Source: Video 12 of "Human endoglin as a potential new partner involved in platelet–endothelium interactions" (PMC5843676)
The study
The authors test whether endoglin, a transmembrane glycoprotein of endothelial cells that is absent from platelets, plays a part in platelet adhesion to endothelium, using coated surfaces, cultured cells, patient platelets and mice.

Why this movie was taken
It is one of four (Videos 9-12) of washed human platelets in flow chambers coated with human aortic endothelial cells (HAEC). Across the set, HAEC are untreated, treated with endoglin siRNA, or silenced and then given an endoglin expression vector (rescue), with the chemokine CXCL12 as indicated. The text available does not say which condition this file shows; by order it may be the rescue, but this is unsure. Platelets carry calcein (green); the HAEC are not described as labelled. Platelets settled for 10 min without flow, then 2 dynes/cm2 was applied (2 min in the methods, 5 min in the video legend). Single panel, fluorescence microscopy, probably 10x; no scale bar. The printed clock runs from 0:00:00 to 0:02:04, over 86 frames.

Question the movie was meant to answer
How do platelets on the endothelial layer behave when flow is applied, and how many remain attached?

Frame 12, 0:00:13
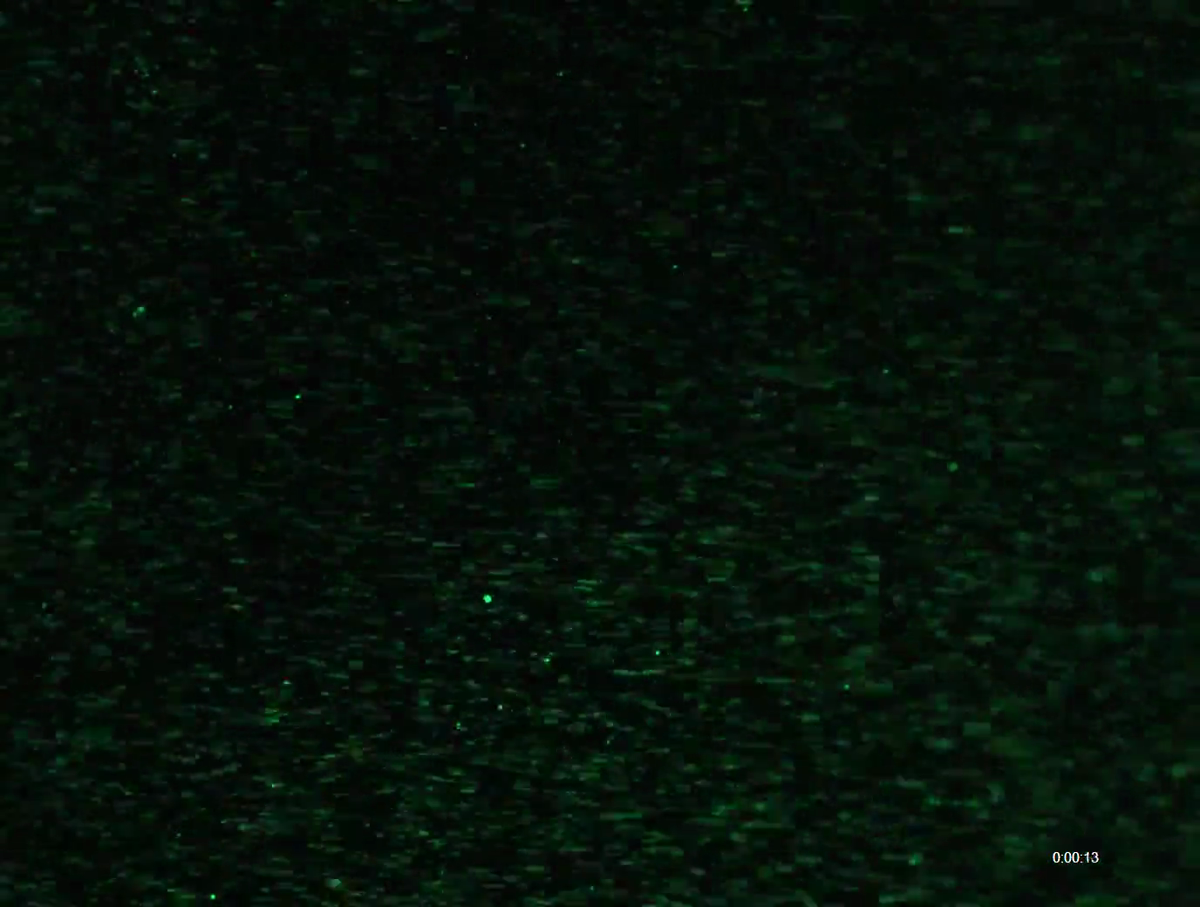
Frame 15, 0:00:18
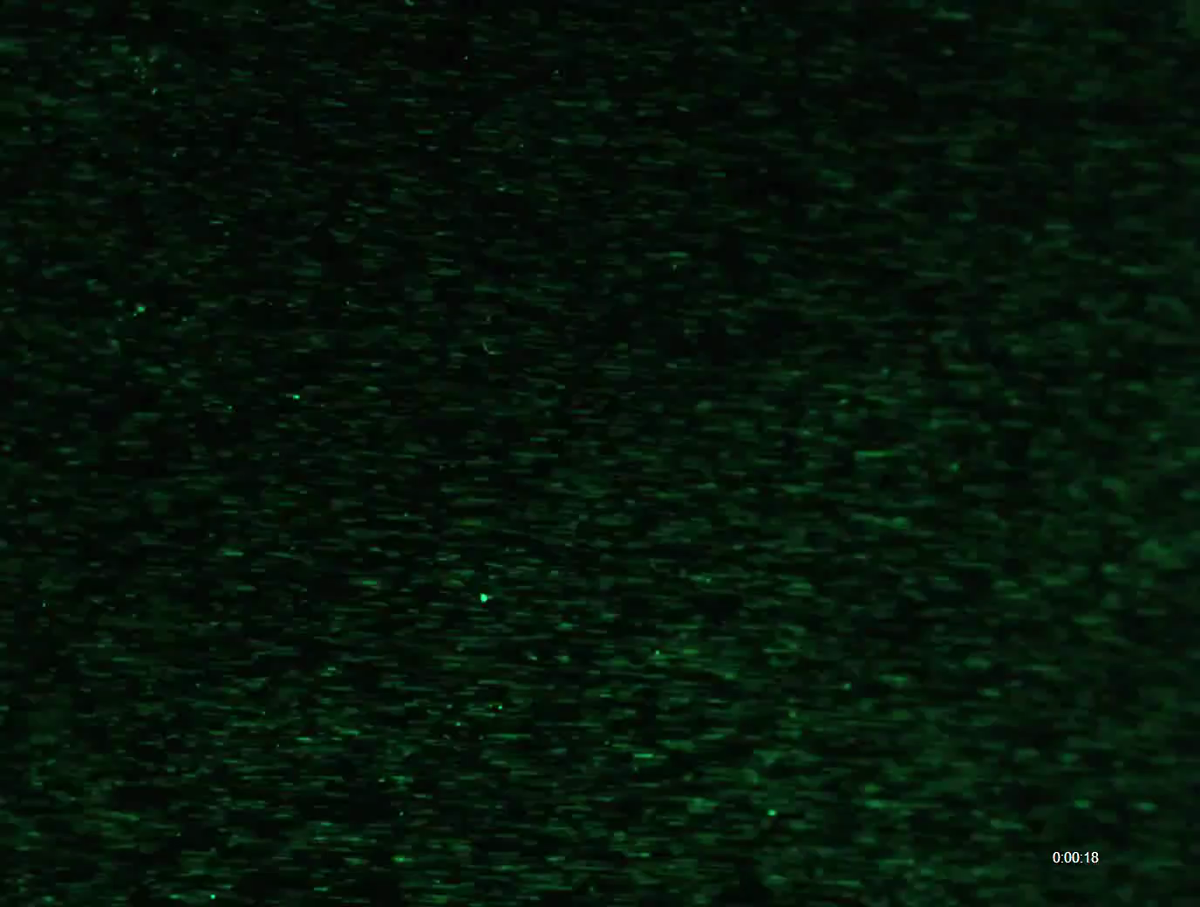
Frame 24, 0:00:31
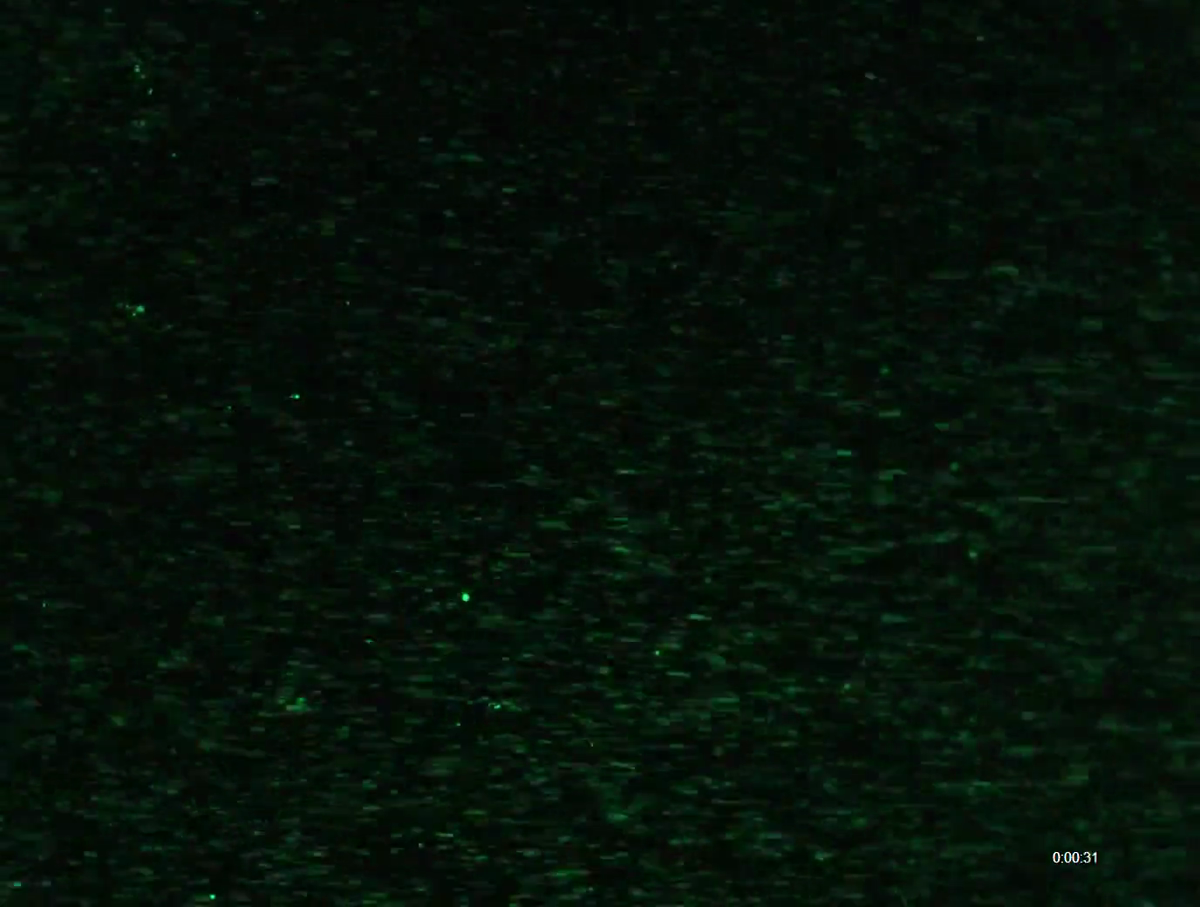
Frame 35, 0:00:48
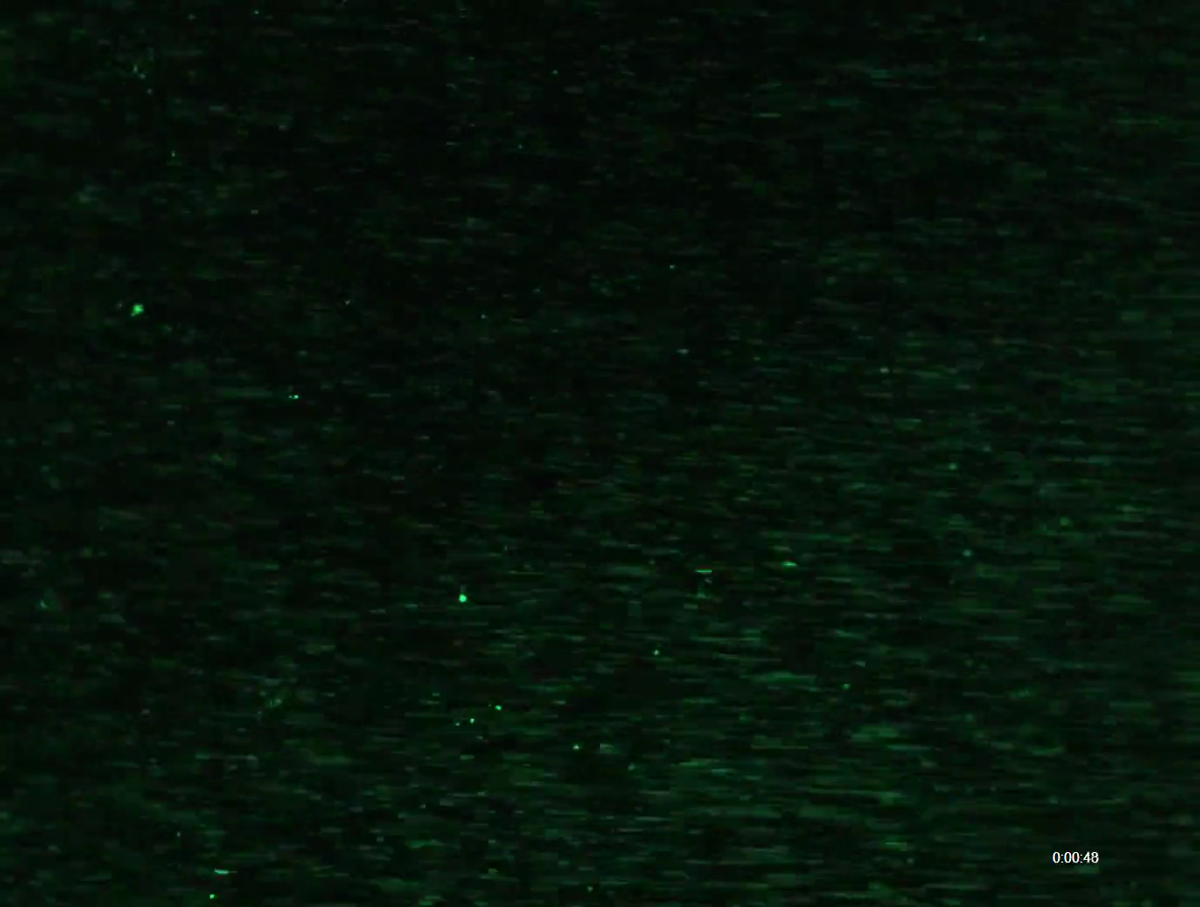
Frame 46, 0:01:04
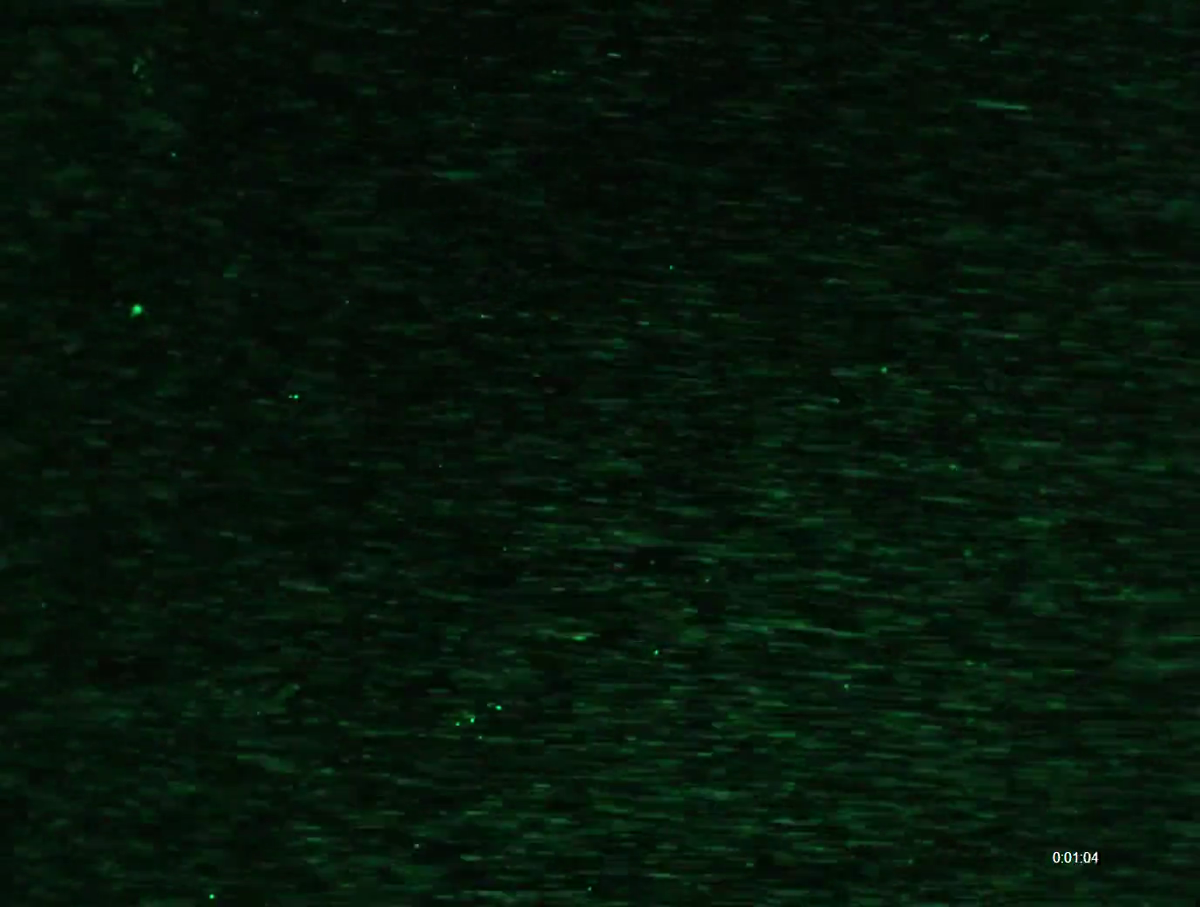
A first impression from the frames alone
The bound body creeps when passing streaks are long and holds when they are short. Frames: transit streaks are long around 18 s, shorten by about 28-36 s to short dashes, and lengthen again from about 42-48 s. The brightest body creeps at 16-24 s, stays put from 24 s to 48 s, slips again at 48-51 s, then leaves at 60-61 s. Its pauses and slips therefore roughly follow the apparent flow speed. Inference: the hold from 24 to 48 s may reflect lower drag rather than stronger bonds, so attachment would be slipping near a force threshold. This also gives another reading of the thinner traffic at 36-39 s: flow may have slowed. The final loss has no matching streak change, and one body is weak evidence.

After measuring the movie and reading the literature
A bound body's slips do not follow flow
In one movie, one bright body stuck to a cell layer slides downstream in two bursts and then leaves, but it also stays still while passing platelets leave their longest streaks, so slower flow does not account for its pauses; the rise and fall of streak length appears in all four sister movies and probably reflects how the flow was started.

Video 12 is the rescue: endothelium silenced for endoglin, given it back, plus CXCL12. Most platelets wash away as flow starts. One very bright body stays for about a minute. The first reader proposed that it creeps when passing streaks are long and holds when they are short, so its pauses might reflect weaker drag.

That claim needs a measured flow, several bodies and imposed steps. The movie has no pump record, and only this one bright body was followed. What can be tested goes against it.

The body's motion is real (n = 1). It slides 17 px downstream over frames 15-19, nearly holds for 16 frames, slides 11 px over frames 35-37, holds again, and leaves at 43-44.

The streaks do shorten a little, by 11-19%, after a first maximum near frame 15, then lengthen to about 1.3 times that maximum by frames 39-50. But the body barely moves in frames 30-35 as streaks pass their first peak, and is most still in frames 37-42, when they are longest. Body speed and streak width correlate at only 0.04-0.15; simulated coupled bodies gave 0.36-0.48, with an overlapping low tail, so power is modest. Among other bound spots in the four movies, 0 of 139 tracks, including 0 of 15 that moved more than 3 px, exceed a correlation of 0.35. Those moves are small, and no planted-signal check was run on them.

The dip and later rise of streak length occur in 4 of 4 aortic-cell movies, whatever the treatment. I infer flow start-up. The Methods mention 1 then 2 dynes/cm2, but that exact step is uncertain: the streak ratio is about 1.6, and in Video 11 the later level does not exceed the first peak. Changing height of the visible platelets may contribute. A movie from another rig was not usable.

What remains seen is one body slipping at irregular times; failing contacts are an inference. Slip 2 falls within the rise, so rising flow may have triggered it, but that is one event. A faint upstream spot before slip 1 cannot be told from a passing platelet.

The paper plots end-point retention only (Fig. 3c; Supplemental Fig. 1). The nearest paper opened measures platelet rolling speed and shear-step stability on VWF. Nothing new is established. A practical point: 58 of 60 moving bound spots, and direct displacement in Videos 9 and 12, run right to left, against the legend.

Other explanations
(a) Instantaneous drag threshold, as proposed. For: slip 1 follows the first streak maximum, slip 2 lies in the later rise. Against: the holds above; rho 0.04-0.15; 0 of 139 other tracks. About 10%; strengthening after each slip could rescue it.
(b) Slip 2 triggered by the rise in flow. For: frames 35-37 lie late in the rise. Against: one event; lags 1-2 show no correlation. About 30%, can coexist with the main reading.
(c) Streak length changes because the visible platelets change height (settled slow ones wash out). For: brightness and vertical blur change too, and Video 11's later level does not pass its first. Against: thin sharp streaks show the same dip and rise. About 40% for a contribution; not separable without depth data.
(d) Exposure change: about 5%; not excluded by metadata, but early streak growth comes with displacement growth.
(e) Codec or stage artefact: bumps about every 12 frames, frames 1-3 identical, 2 px jitter at frame 27, single-frame flash in Video 11 at frame 24; too small or at the wrong frames. About 3%.
(f) An upstream tail holds, then releases, the body. For: a small spot upstream at frames 15-17, absent at 19. Against: a passing platelet would look the same; nothing similar was seen at slip 2. About 7%; not testable at 10x.

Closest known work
PMC12335590 (passages opened): nearest. Platelet rolling velocity on VWF at 1500 s-1, and a stability challenge raising shear to 9000 s-1. Same: bound platelets moving under flow, shear steps to test hold. Differs: coated surface, high shear, integrin blocked for rolling, many platelets.
PMC13385270 (passages opened): platelets on VWF or antibody under 1000 s-1 form rear tethers; bodies can detach. Relevant only to the faint tail; differs in shear, resolution and label.
PMC1802753 (passages opened): adhesion and detachment on fibrinogen at fixed shear rates; no single-body tracking.
PMC8230032 (not opened): leukocyte tethers.
Left as new: nothing established. One body's two slips on endoglin-rescued HAEC are an anecdote.

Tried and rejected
First trackers started at frame 1 and lost the body, which moves about 72 px between frames 3 and 4; restarted at frame 4. Median component length is coarse and jumps at periodic frames; replaced by autocorrelation width and thin-streak percentiles. Calibrated length is undefined for many frames of Videos 9-11. My earlier statement that all four movies rise past a first plateau was too wide: Video 11 does not. Pooled Video 12 tracks moving over 2 px downstream fell from 0.24 (frames 4-9) to 0.00 (34-44) as streaks lengthened, but loss of weak spots biases this. Upstream crawling was considered because of the legend and rejected. Video 8 as a different-rig control gave no usable streak series.

